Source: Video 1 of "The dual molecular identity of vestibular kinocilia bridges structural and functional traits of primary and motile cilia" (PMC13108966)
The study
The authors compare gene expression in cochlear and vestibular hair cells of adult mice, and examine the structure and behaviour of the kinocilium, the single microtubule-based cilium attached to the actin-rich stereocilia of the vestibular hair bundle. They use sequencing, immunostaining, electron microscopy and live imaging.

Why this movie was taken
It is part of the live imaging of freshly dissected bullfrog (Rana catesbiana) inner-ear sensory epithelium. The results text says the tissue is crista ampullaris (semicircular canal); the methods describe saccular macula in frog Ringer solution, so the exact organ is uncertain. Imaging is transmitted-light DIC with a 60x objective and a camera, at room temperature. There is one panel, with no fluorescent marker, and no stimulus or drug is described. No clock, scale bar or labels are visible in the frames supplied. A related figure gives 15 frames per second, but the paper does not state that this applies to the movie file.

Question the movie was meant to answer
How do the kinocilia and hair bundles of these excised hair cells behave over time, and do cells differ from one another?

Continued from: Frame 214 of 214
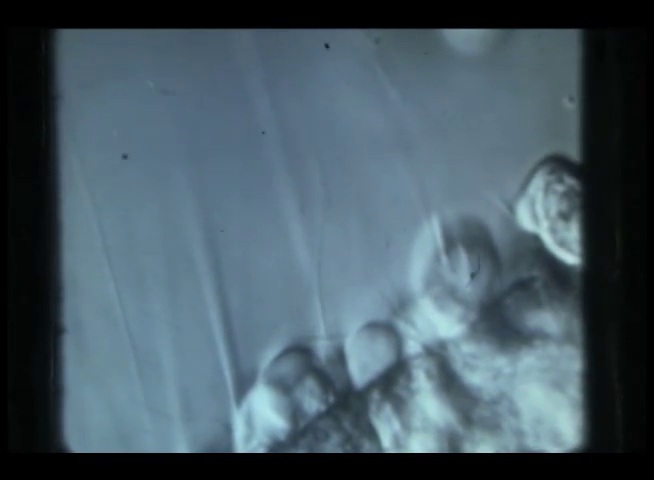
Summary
A vestibular hair cell carries one microtubule-based kinocilium beside its actin-filled stereocilia. It normally couples head-driven movement of the overlying matrix to the bundle, opening transduction channels. Here one hair cell, between the two smaller domes, repeatedly beats its kinocilium with no described stimulus. The shaft is already bowed in frame 1, is back near upright by frame 8, and then makes ten full excursions. Bowed phases (about frames 22, 42, 60, 80, 104, 125, 145, 162, 185 and 206) recur every 17 to 24 frames, on average about 20, without slowing. That would be roughly 1.4 seconds at the unconfirmed 15 frames per second, but every fifth frame is a repeat, so the true speed is unknown. The stroke is asymmetric: the shaft moves outward, away from the large dome, over some thirteen to fifteen frames, and returns in six or seven. In the return the lower shaft reverses first and passes beyond upright toward the large dome while the upper shaft is still bowed. The foot barely shifts. This favours dynein-driven axonemal bending over a passive shaft moved by its bundle, but identifies no motor. Meanwhile the pointed bundle and the long processes beyond the smaller domes show no comparable movement, and the domes stay stable.

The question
The movie answers it partly. One kinocilium moves spontaneously, repeatedly and with large bends; frames 50, 134, 172 and 214 show it near upright, frames 80, 122 and 204 bowed, and frames 62, 84 and 127 the faint lower shaft past upright. Cells do differ: the pointed bundle and the long processes beyond the smaller domes keep their lines throughout. That stillness argues against bulk flow or tissue drift. One exception is small: the far end of the long process in line with the pointed bundle sways by about a tenth of the active shaft's travel, locked to its beat, probably because moved fluid rocks it. The true frequency, the upper shaft during the return and the stereocilia of the active cell are not resolved. With one active cell, the movie cannot say how common motility is, why neighbours are quiet, or whether it occurs beneath an intact matrix.

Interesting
1. The outward stroke is slow and the return fast and base-first (frames 59–67, 104–111, 124–131). Dynein activity might switch sides of the axoneme at the base and spread outward, as proposed for other cilia [PMC6249098]. Fairly sure of the asymmetry, less of the cause: movement out of focus could hide part of the return, and a passive shaft would also lag its base. High-speed imaging at several focal depths would test this.

2. The shaft bends just above a nearly still foot (frames 122, 204). The stereocilia might restrain the base, so that beating only weakly drives transduction. Low confidence, because the foot is not clearly the bundle. Tracking both structures while recording transduction currents, before and after cutting their links, would test it.

3. A neighbour's long process sways in time with the active kinocilium, while the bundle below it does not move. Beating in one cell might stir fluid enough to rock nearby kinocilia. Moderately sure of the sway, unsure of its cause. Tracer beads in the fluid, and stopping the active cell alone, would separate flow from weak motility of the neighbour's own.

